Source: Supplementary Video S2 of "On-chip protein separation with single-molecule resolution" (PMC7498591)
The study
The authors build a silicon and glass microfluidic chip that performs SDS-PAGE in a channel about 0.65 µm deep and 50 µm wide, and image individual fluorescent proteins by widefield microscopy as an electric field drives them along it.

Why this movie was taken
It is part of the basic description of the device, after sample loading. No cells are present. The sample is purified bovine serum albumin (BSA), denatured in SDS and covalently labelled with the red dye Atto647N; bright signal is labelled protein. A plug of protein is driven by 30 V (60 V/cm) from buffer-filled channel towards a region where polyacrylamide gel was cured by UV light (12,500 mJ/cm²). The view is at the gel interface; its position and the channel walls are not marked. The positive electrode is at the right end of the channel. Single greyscale panel, 641 nm excitation, 60× oil objective, acquired at 19.31 frames per second; field about 136 × 136 µm (about 0.267 µm per pixel). No clock or scale bar is printed.

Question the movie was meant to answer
How do the labelled proteins move and distribute themselves along the channel at the gel interface over time?

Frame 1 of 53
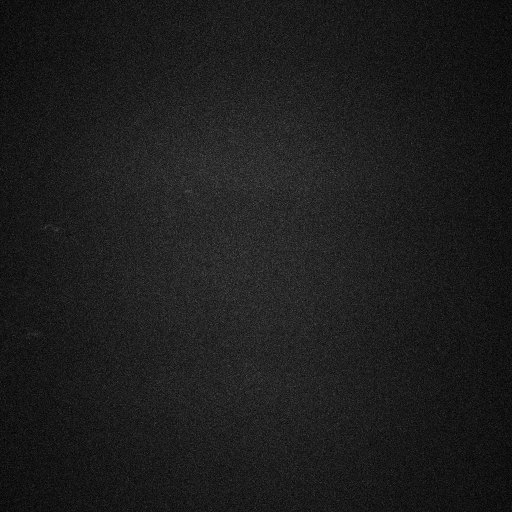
Single protein molecules are being pulled through a shallow, buffer-filled slit toward a polyacrylamide sieve. SDS unfolds BSA and coats it with negative charge, so each chain should migrate toward the positive electrode at the right. In open buffer, SDS-coated proteins of different sizes move at nearly the same speed; in gel, the polymer mesh adds size-dependent drag, which is the basis of SDS-PAGE. The movie probes what happens where one medium meets the other: whether BSA slows, piles up or enters the gel. The 0.65 µm depth keeps molecules close to focus, so Atto647N can report them individually.

At this moment the plug has barely arrived. Only two clear smears, probably single molecules or small clusters, lie near the upstream, left side, with a fainter, more compact signal farther along; the rest of the channel appears almost empty of resolvable protein. The smears stretch about 5 µm along the channel, and one zigzags, as expected if a molecule drifts and diffuses during one exposure. If exposure fills the 52 ms frame, that length sets a ceiling near 100 µm/s; optical blur and diffusion also lengthen a smear, so the true drift is probably slower, and one frame cannot prove motion. The broad central glow is probably illumination and background rather than protein, and nothing yet locates the gel edge.

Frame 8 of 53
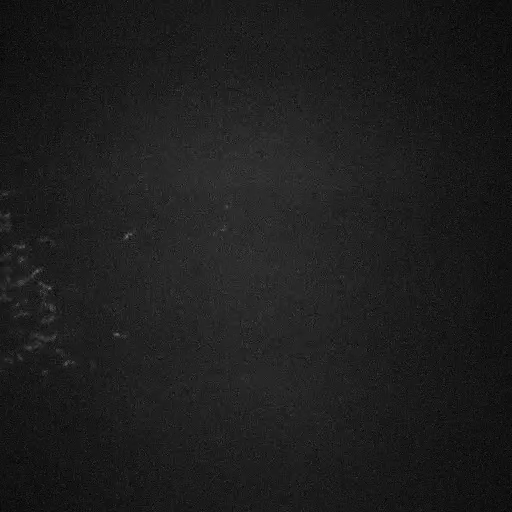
The leading edge of the BSA plug has now arrived, and the field is carrying its molecules toward the positive electrode. The two forerunners can be followed from frame to frame: each advances about 20-22 µm in 0.36 s, or roughly 60 µm/s. Their smears change shape, and each molecule also wanders about 1 µm sideways per frame, because diffusion blurs the steady drift.

Behind them, dozens of molecules or small clusters enter as a ragged front, advancing at a broadly similar speed. The front spans nearly 50 µm, so protein occupies most of the channel width and reveals roughly where the walls lie. Its raggedness probably reflects sample dispersion, diffusion or uneven flow.

Fainter molecules farther downstream seem slower, perhaps sensing the gel, but their identities are uncertain between frames. The forerunners show no clear arrest, and nothing has accumulated ahead of them, so the interface remains unlocated.

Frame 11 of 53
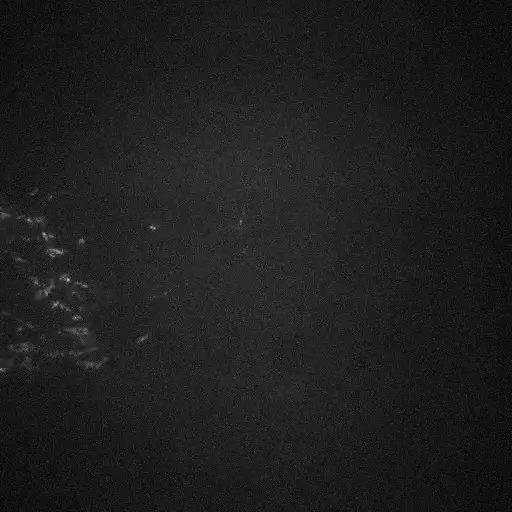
The field keeps driving the BSA plug downstream, and the molecules ahead of it may be starting to feel resistance. Over these 0.16 s, both forerunners advance only 6-7 µm, about 40 µm/s compared with roughly 60 µm/s earlier, while the faint molecule farthest along moves about 30 µm/s. Traceable parts of the dense front still travel at roughly 45-60 µm/s, so it is gaining slightly on the forerunners.

Slowing with distance would fit a gradual gel edge, where stray UV or diffusing radicals leave a loose mesh before the full sieve; a weaker local field could do the same. The evidence is thin: the molecules also wander a couple of micrometres sideways, and similar diffusion along the channel could distort such short measurements.

More protein is entering behind, and signals in the front increasingly overlap into brighter clumps. These clumps still advance, so they probably reflect crowding as the denser plug arrives rather than stacking at a fixed boundary.

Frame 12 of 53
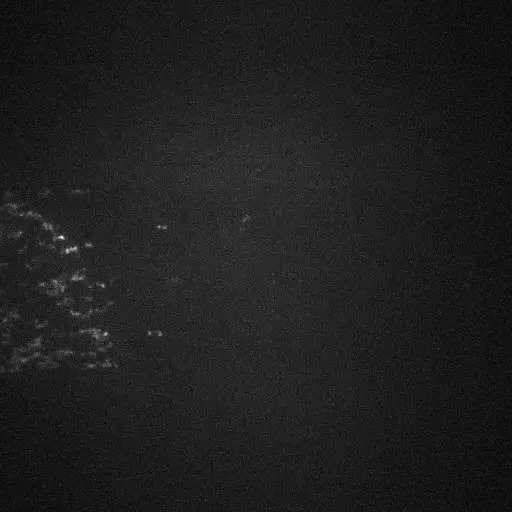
The BSA plug is still drifting toward the positive electrode, and this 52 ms step alone is too short to test whether the forerunners are slowing. The lower one advances about 3 µm (roughly 60 µm/s), and the upper one about 2.4 µm (roughly 45 µm/s), while most clumps that can be matched in the dense front move about 3 µm. Sideways wandering of about 1 µm per frame shows how large the thermal part of any step is, so a single step can miss the true drift by a third or more.

Taken over longer stretches, the slowing holds: both forerunners averaged about 60-65 µm/s when they entered but only about 45 µm/s over the last four steps. The faint molecule farthest downstream is slower still, at about 25-30 µm/s, so speed appears to fall with distance along the channel, as a graded gel edge would predict.

The lower forerunner now appears as two spots about 3 µm apart. One chain that moved unevenly or blinked during the exposure, or two molecules separating, would fit. Protein is not yet stacking at any fixed line, so the gel edge is not sharp enough to locate.

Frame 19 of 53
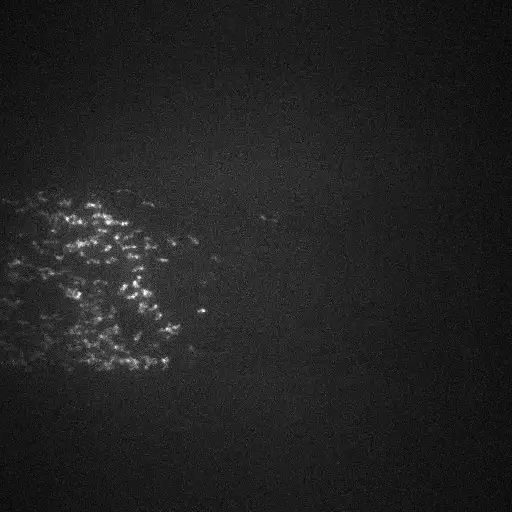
The BSA molecules are slowing as they move toward the positive electrode, so the leading part of the plug is compressing while more protein enters behind. Over 0.36 s the lower forerunner advances about 12-13 µm (roughly 35 µm/s) and the upper one about 8-9 µm (23 µm/s), well below their initial 60 µm/s. The faint molecule farthest along makes only about 12-16 µm/s, though it travels close to a second one and the two are hard to tell apart. Traceable clumps in the dense front still manage about 45 µm/s, and those just entering about 55-60 µm/s, halving the lower forerunner's lead from about 12 to 6 µm.

Leading molecules also appear as tighter spots, while some upstream ones remain smeared, so probably both drift and diffusion are reduced. That favours drag from a gradually thickening polymer mesh over a weaker field alone, though diffusion still blurs individual speeds. Some of the brightening comes from each molecule's photons falling in a smaller spot and from stronger illumination toward mid-field, so it is not a simple count of protein, although crowding is real too. No molecule is clearly trapped, and no sharp line marks the gel edge.

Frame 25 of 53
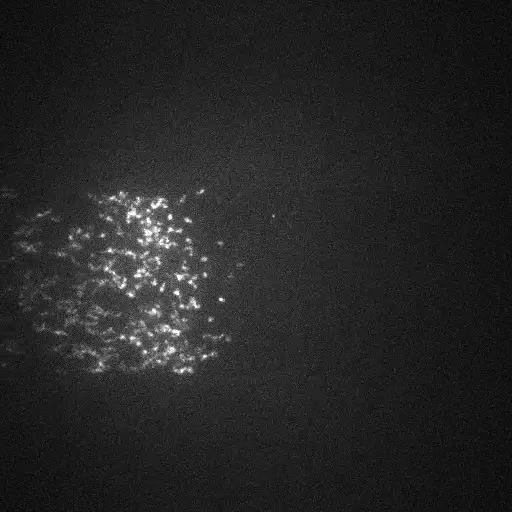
The BSA plug is compressing into a dense band because its leading molecules are losing speed while those behind keep catching up. Over 0.31 s the lower forerunner advances only about 5 µm (16 µm/s, half its previous rate), and the upper one about 7 µm (23 µm/s). The faint molecule deepest in the channel creeps at perhaps 7 µm/s, though it had a dim neighbour that makes the match uncertain. Molecules in the dense front still cover roughly 10-13 µm (30-45 µm/s), so in the lower channel some have drawn level with the forerunner.

Speed thus falls with depth, and molecules sharpen from smears upstream to compact spots at the front. A weaker field would slow drift without suppressing diffusion, so this strengthens the case for a progressively tighter polymer mesh. The front is also more even across the channel, as expected if each part meets resistance at a similar distance. Upstream protein looks sparser, either because faster molecules are spaced out and blurred or because the plug's tail is approaching. The tracked forerunners still creep forward, so the edge seems graded rather than a wall.

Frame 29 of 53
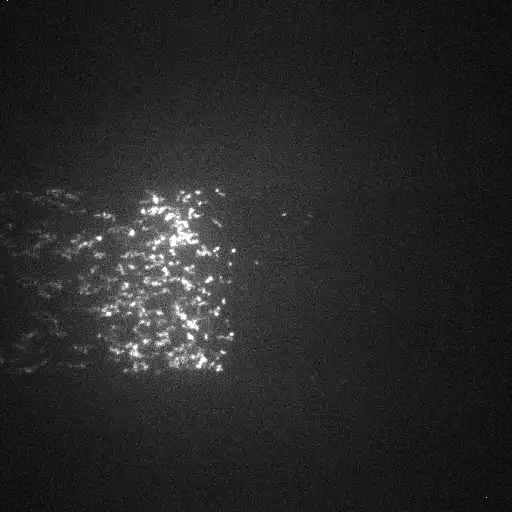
The BSA front is now well inside a broad zone of rising resistance, so its leaders lag while protein behind keeps arriving and stacks. Speed falls steadily with depth: molecules just entering still make about 65-70 µm/s, those a few tens of micrometres farther on about 35-45 µm/s, those near the front about 20 µm/s, and the leaders about 10-17 µm/s. The half-maximum rear of the dense zone therefore advances about 6-7 µm in 0.21 s while its leading molecules gain about 3 µm, and the front straightens across most of the width, as expected if each part of the channel meets the same resistance at a similar distance.

Individual chains scatter around this trend. The lower forerunner advances only about 0.5 µm, while the upper one makes about 15 µm/s at a similar depth, and two faint signals already beyond the front advance at roughly 14 and 21 µm/s. A brief snag in the mesh could hold one chain back, but in-gel diffusion over so few steps can also mask a drift this small, so one pause does not mark a barrier.

Protein clearly gets past the front, so the gel is penetrable; the faint leaders could be lightly labelled BSA or smaller species. Sparse smears keep entering upstream, so the plug is thinning but has not ended.

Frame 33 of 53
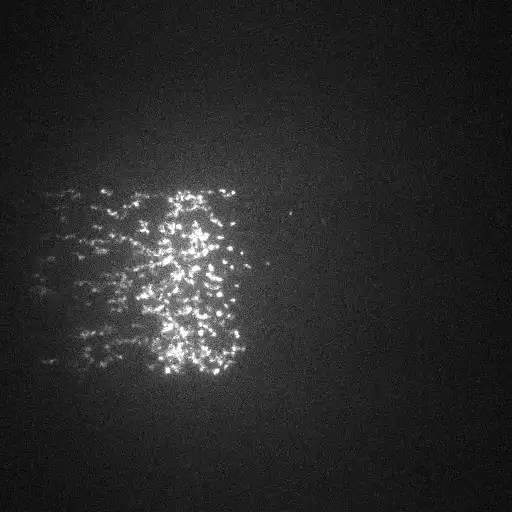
The BSA plug keeps stacking because molecules still in the more open medium outrun those in the resistive zone. Over 0.21 s the rear half-maximum of the dense band advances about 5 µm (roughly 25 µm/s), and the thin tail behind it 40-65 µm/s, while the leading molecules gain only about 2-3 µm (9-15 µm/s). The stretch holding most of the labelled spots shortens from about 46 to 40 µm, whereas its dense core narrows only slightly, from about 23 to 22 µm. The leaders now align within a few micrometres across the channel, as expected if the mesh tightens at a similar distance throughout.

The leaders keep creeping forward, including those near the lower wall, so they are being slowed rather than held. Two faint signals beyond the front also advance, at about 8-12 µm/s, supporting a penetrable gel.

The channel's upstream end is now nearly clear of resolvable protein, so most of the plug's tail has probably entered. With little protein left to arrive, stacking now comes mainly from that tail closing in.

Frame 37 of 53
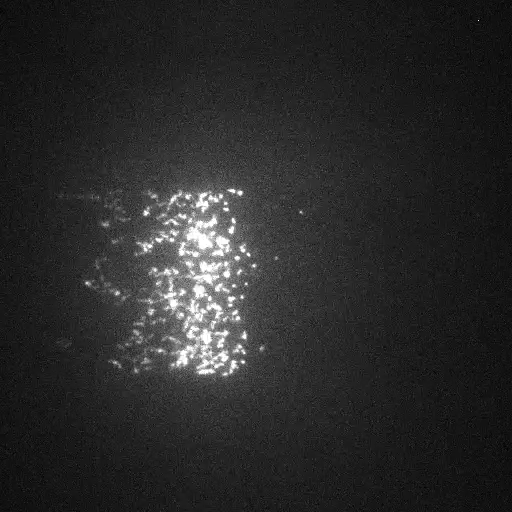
The BSA plug is still stacking, and its leaders now migrate slowly but steadily, suggesting they are travelling through gel. Over 0.21 s, leaders at both walls and mid-channel advance about 2 µm (9-11 µm/s), while two faint signals farther in make about 11-13 µm/s. Such similar speeds suggest that resistance levels off after a graded entry zone. Trailing smears still cover about 9-14 µm (45-67 µm/s), fastest when farthest upstream, so, measured against the roughly 60 µm/s seen on entry, crossing costs BSA about six- to eightfold in speed. The dense band's half-maximum rear gains about 6-7 µm while its front gains about 3 µm, narrowing it from about 22 to 18 µm.

Near the lower wall, a faint signal slips ahead of the front at about 20-25 µm/s; it is smeared at first but sharpens to a compact spot by the end. It could be a smaller, more mobile species, such as a BSA fragment, but the sharpening fits an ordinary chain that crossed a looser patch of mesh equally well. A few weak stragglers still enter upstream, so the tail is thin rather than sharply ended.

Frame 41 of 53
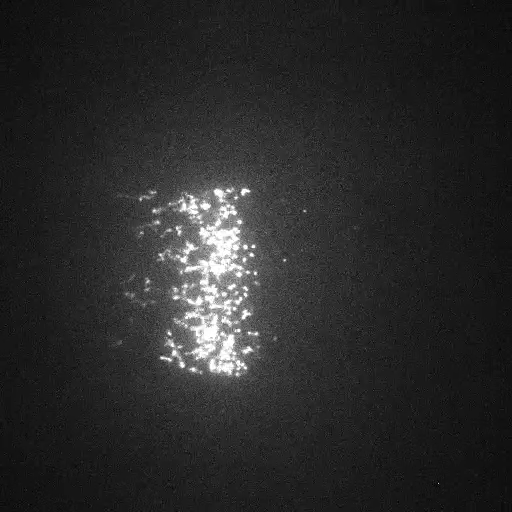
The last of the BSA plug is catching up with its slowed leaders, so the population keeps concentrating at the gel entrance. Over 0.21 s the last straggler near the lower wall advances about 14 µm (70 µm/s) and the rest of the thin tail about 9-12 µm (45-60 µm/s), while the leading edge gains only about 2 µm (8-10 µm/s). The stretch holding most of the labelled spots consequently shortens from about 35 to 27 µm, and no resolvable protein follows it.

As a group the leaders keep nearly the speed they had at frame 37, although single molecules range from about 5 to 15 µm/s, as diffusion would produce over such small steps. This supports resistance that has largely levelled off. Leading molecules remain compact, whereas stragglers smear, consistent with a sieve damping both drift and thermal motion.

Ahead, two compact faint signals make about 4 and 10 µm/s, with the deeper one slower. Near the lower wall one compact spot pauses and dims while a fainter one appears about 3 µm farther on; whether a single chain jumped or one faded and another emerged cannot be told, so this signal no longer argues for a faster species.

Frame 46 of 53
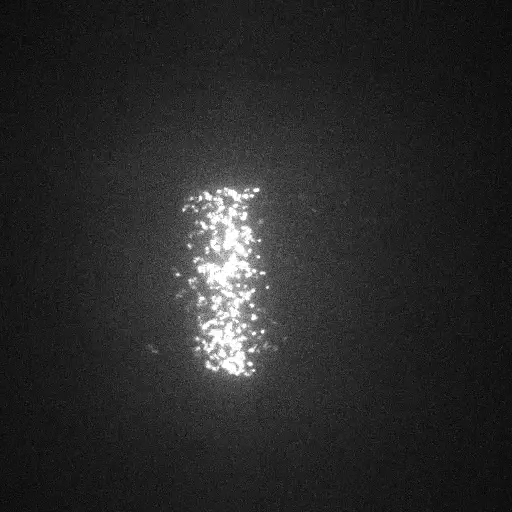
The BSA plug is gathering into one narrow band at the gel entrance, as its last molecules meet the same drag as the leaders. Over 0.26 s, trailing molecules near the upper wall gain about 10 µm (roughly 40 µm/s) and lose their smears, showing that the mesh is damping their motion. Leaders at both walls and mid-channel advance only 2-3 µm (8-11 µm/s), so, apart from one faint straggler, the plug shortens to about 23 µm.

The leaders' speed has changed little since frame 37, so resistance does seem to level off. A faint signal farther in moves similarly (about 10 µm/s); another vanishes, probably by blinking or bleaching.

The faint signal ahead of the front near the lower wall also moves at about 10 µm/s, like ordinary BSA in the gel, which further weakens the case for a fast fragment. Other faint, blurred signals now lie just ahead of the front there; they could be weakly labelled chains or smaller species escaping the band.

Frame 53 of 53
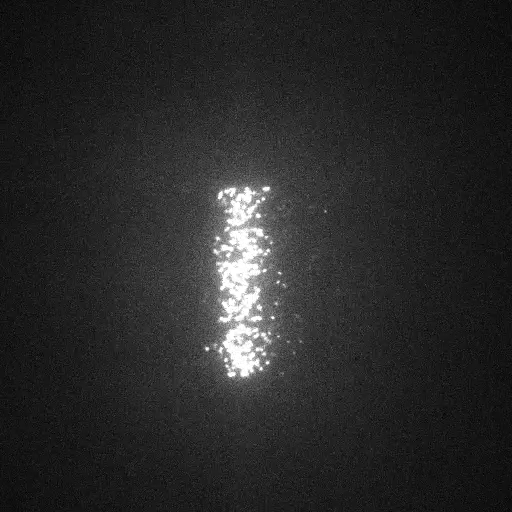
The BSA plug has nearly finished stacking, because its rear has now reached the resistive medium too. The rear at the upper wall runs at about 35 µm/s early in this 0.36 s interval but only about 11-15 µm/s by the end, close to the leaders' 7-10 µm/s, which barely changes. The band shortens from about 23 to 15 µm, leaving out the last straggler. That straggler covers about 14 µm, then sharpens from smear to compact spot as it reaches the band, repeating the leaders' transition.

Steady leader speed supports a graded entry opening into roughly uniform gel, with mobility about seven- to eightfold below that on entry. The rear is still slightly faster than the front, so the band should now travel on with only a little further compression.

Faint signals ahead near the lower wall also become compact and move at about 10 µm/s, so nothing here requires a smaller fragment; weakly labelled BSA is at least as likely. The deepest traceable molecule keeps 7-10 µm/s, so protein is migrating through the gel rather than being blocked at its edge.

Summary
SDS unfolds BSA and gives it negative charge, so the field pulls each chain toward the positive electrode. Chains entered at roughly 60 µm/s, wandering about 1 µm sideways per frame; in the resistive region, very probably polyacrylamide mesh, they moved at about 7-10 µm/s. A few forerunners came first and slowed progressively as they advanced, already to about 45 µm/s by 0.5-0.6 s; the plug's ragged front had entered by 0.36 s (frame 8). From about 0.9-1.2 s (frames 19-25) the front itself slowed while later molecules kept arriving at 30-60 µm/s, so the plug compressed from the front. By 1.45 s (frame 29) its front was nearly straight across the channel, and by 1.66 s (frame 33) the upstream end had mostly cleared. The dense core, measured at half its peak intensity, narrowed from about 23 µm at 1.45 s to 18 µm at 1.86 s (frame 37) and 11 µm at 2.69 s (frame 53). By then nearly the whole plug lay within about 15 µm, its rear only slightly faster than its leaders. The band kept moving forward.

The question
The movie answers this clearly for motion and redistribution, but only partly for the gel itself. BSA drifts toward the positive electrode, slows about seven- to eightfold, stacks because its rear outruns its front, and continues as a compact band. Frames 8-12 show fast, dispersed arrival; frames 19-29 show slowing and straightening; frames 33-53 show compression, with leaders steady at roughly 8-11 µm/s. Molecules passing a given place do so at nearly the same speed early and late, so the slowing belongs to position in the channel and is not a fading voltage or a jam caused by the plug. Protein is not blocked. The gel edge is inferred from behaviour, since it is unmarked, and no gel-free control or field measurement is shown. The dense band saturates the image, so its brightness does not count molecules. With one protein, the movie does not demonstrate separation by size.

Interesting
1. Slowing extends over roughly 40 µm instead of occurring at a line: about 60 µm/s on entry, 40 about 20 µm farther on, 20 another 15 µm in, and about 8 near the final band. The same paper's movie of protein leaving the gel shows speed rising again over a similar distance. Partial curing from stray UV, diffusing radicals or oxygen could leave a graded mesh; in other polyacrylamide gels, oxygen during curing is estimated to leave loose layers about 10-50 µm deep [PMC10510045]. I am confident of the gradient, less of its cause. Mapping speed against position for different mask edges, UV doses and degassing, with an uncharged tracer for mesh density, would test it.

2. Molecules change from smears to compact spots as they slow, and their sideways steps shrink from about 1 µm to about a third of that per frame. Slower drift cannot shrink sideways steps, so the mesh very probably damps diffusion as well as drift. A weaker local field could still contribute to the slowing. Switching the field off and measuring diffusion on both sides would separate the two.

3. Faint molecules lie ahead of the band (frames 29, 37 and 53), most at speeds similar to its leaders. They could be weakly labelled BSA, fragments or an early-arriving fraction; I am unsure which. Counting dyes by stepwise bleaching, tracking them farther into the gel, and comparing size-purified BSA would help.

